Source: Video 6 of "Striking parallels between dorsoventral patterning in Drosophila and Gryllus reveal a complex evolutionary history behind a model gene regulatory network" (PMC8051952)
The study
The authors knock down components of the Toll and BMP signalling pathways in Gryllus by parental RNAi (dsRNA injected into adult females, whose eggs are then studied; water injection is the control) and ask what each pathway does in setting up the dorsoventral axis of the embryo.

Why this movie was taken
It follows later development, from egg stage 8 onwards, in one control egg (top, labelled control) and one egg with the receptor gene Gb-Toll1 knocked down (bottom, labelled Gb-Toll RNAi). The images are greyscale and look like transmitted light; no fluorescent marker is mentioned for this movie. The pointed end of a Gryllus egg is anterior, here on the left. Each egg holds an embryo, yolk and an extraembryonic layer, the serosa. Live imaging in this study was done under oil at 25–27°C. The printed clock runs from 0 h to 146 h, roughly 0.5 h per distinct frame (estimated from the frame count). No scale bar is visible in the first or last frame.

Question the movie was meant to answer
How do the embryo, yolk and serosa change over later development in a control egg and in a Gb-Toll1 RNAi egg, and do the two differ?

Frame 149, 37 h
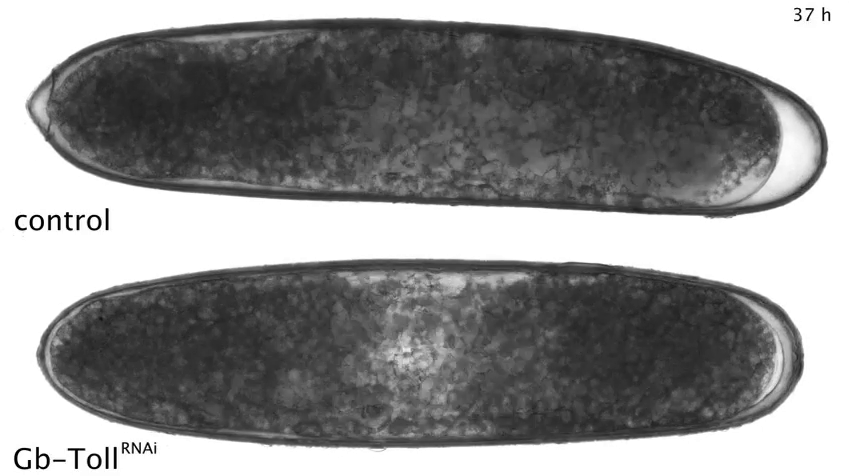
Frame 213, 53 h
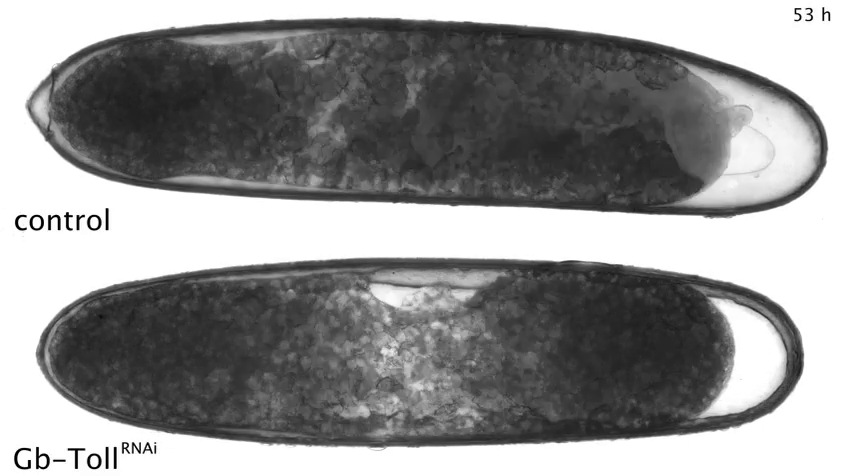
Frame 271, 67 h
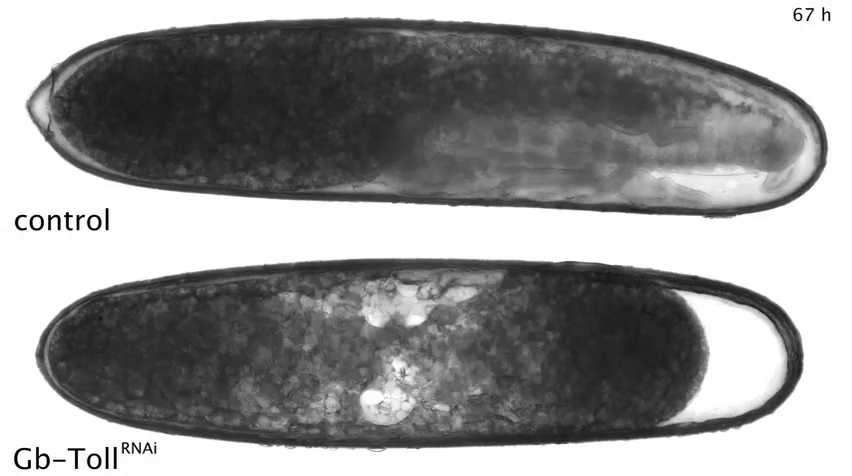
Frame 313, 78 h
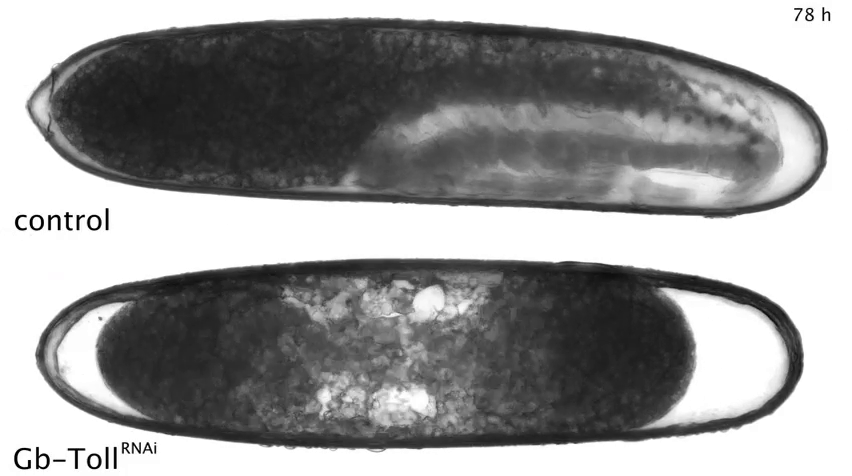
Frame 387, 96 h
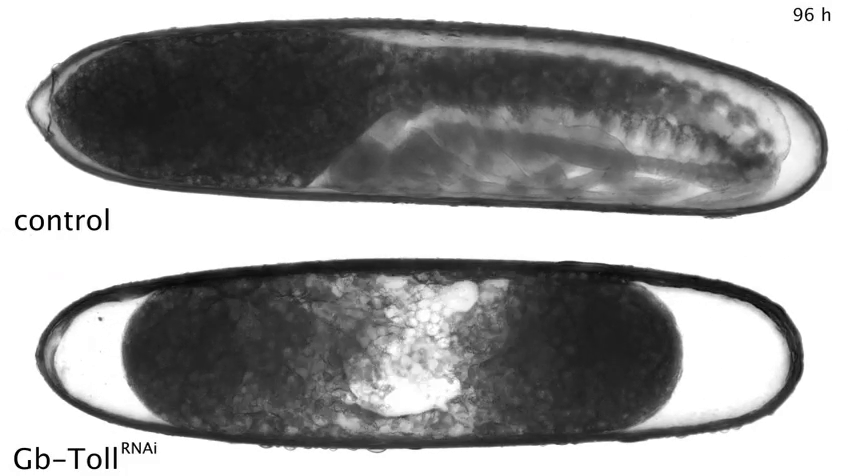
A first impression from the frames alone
Knockdown yolk compartment loses about two fifths of its length while the shell keeps its size. By eye from the sheets, the knockdown yolk mass falls from nearly full egg length to about 78% at 78 h, 70% at 115 h and 61% at 137 h. It still spans the egg's width, and the shell outline does not shrink. Yolk and water are nearly incompressible, so contraction alone cannot explain this. Fluid probably crosses the serosa into the space under the shell, or yolk is consumed and its water released. A serosa that keeps exporting fluid because no embryo takes over would be a transport phenotype, separate from failed katatrepsis. The notes weigh contraction against water loss from the egg. A constant shell favours transfer inside the egg, but only the two-dimensional outline is visible.

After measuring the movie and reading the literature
Knockdown yolk sac shrinks about a quarter
In the one filmed cricket egg lacking the Toll receptor, the membrane-wrapped yolk shortens by about a third and loses an estimated quarter of its volume inside a nearly unchanged shell, so fluid probably moves from inside the membrane to the outside; the paper already describes the retreat and the fluid-filled ends, and how the fluid moves was not tested.

The mechanism could not be tested here, and each condition rests on one filmed egg.

A cricket egg is a shell enclosing a serosa-wrapped bag of yolk and embryo. In the control the bag first pulls back from the rear, then the embryo emerges (katatrepsis) and reoccupies that space. In the Gb-Toll1 knockdown no embryo emerges, and the first reader noticed that the bag goes on shrinking.

In that 1 of 1 egg this is largely right. The bag falls from 96% of egg length to 62% at 137 h, while shell length stays at 768-771 px. Loss begins around 33-37 h, not frame 118. The vacated ends are tapered, so length exaggerates volume: with round cross-sections assumed, the loss is 26-30% over twelve segmentation settings. Yolk filled the outline at the start, so hidden widening is unlikely, but one view cannot exclude it.

With a constant shell, outside fluid should come from inside. That inference is reasonable, though a 4.5% rise in outline volume leaves room for a little imported water. A separate transport phenotype is not supported. The control opens the same rear gap before katatrepsis. One tkv egg retreats slowly and then jumps by about 13% of egg length. The Toll1 loss stops, with slight reversal, after 137 h, and includes two fast anterior steps. These look mechanical, but I could not separate leak from redistribution of thin films. Clear fluid also gathers inside the bag.

Against my reading: the knockdown gains outside fluid about twice as fast as the early control, detaches at the front as the control does not at that age, and anterior movement speeds up again at 115-127 h, partly a segmentation fault. Prolonged normal retraction is therefore not the whole story.

The source paper reports detachment at both ends, yolk compaction and large fluid-filled polar spaces, in Toll1 and dl1 knockdown. In what I read it gives no volume and no fluid source. In Tribolium the serosa contracts autonomously without rupture, reported as shared with Oncopeltus. Unresolved contraction with outward fluid passage is my best account, about 65%; persistent active export is about 20%.

What is left as new is a measured curve of a described phenotype. Automatic edges at frames 511-517, and in the control after 42 h, failed and are not used as evidence.

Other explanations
1. Persistent active export by the serosa (first reader's transport phenotype), about 20%. FOR: slow loss over about 90 h; knockdown rate about twice the early control. AGAINST: stops and slightly reverses after 137 h; fast steps; clear fluid also collects inside the serosa. No inhibitor or marker: not testable here.
2. Hidden widening or hidden fluid along the viewing axis, as the whole cause, under 10%. FOR: one view only; flank slivers appear just before the 77 h step and close partly after it (2.8 to 0.7 px at threshold 120). AGAINST: yolk filled the outline at 0-33 h, and the whole deficit would need a large gap seen in no flank.
3. Water from outside, minor at most. FOR: the tkv egg enlarges from 779 to about 845 px between 55 and 82 h, unless zoom changed; eggs lie on agarose. AGAINST: outline rises at most 4.5% here.
4. Yolk consumption releasing water, under 5% as main cause: could explain internal clearing, but does not by itself move volume outside the serosa.
5. Dying egg: not excluded late; the paper scores this as class II phenotype, separately from dead/arrested.

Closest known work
PMC8051952 (source, opened in passages and figures): nearest; same phenotype, contraction and fluid-filled poles. Left as new: only the length and volume curve, and the stepwise course.
PMC4786423 (opened, passages): Tribolium Tc-zen2 RNAi serosa contracts strongly without rupture, described as autonomous and conserved with Oncopeltus. Same: contraction when opening fails. Differs: species, gene; no fluid budget in passages read.
PMC4407881 (opened, passages): Rhodnius dorsal pRNAi disturbs embryo placement and anatrepsis; no yolk compartment shrinkage in passages read.
PMC9574640 (opened): introduction to a theme issue, nothing relevant in passages read.
PMC4423117 (abstract only): Oncopeltus Toll; not compared. Panfilio et al. 2006 (Oncopeltus zen) seen only as a citation.

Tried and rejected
Automatic control edge after 42 h (follows yolk). Automatic knockdown edge at frames 511-517 (faint membrane). Volume conservation across the anterior steps: apparent losses 2.4e5-2.9e5 px3 depending on threshold, with slivers closing only partly, so inconclusive. Midbody flank gaps (contaminated by vesicles). Videos 1 and 5 (end too early). Searches on cricket serosa and serosal transport gave no matching paper. In my first draft I called the tkv jump 10-fold larger; it is about 3-fold longer, and its volume was not measured.

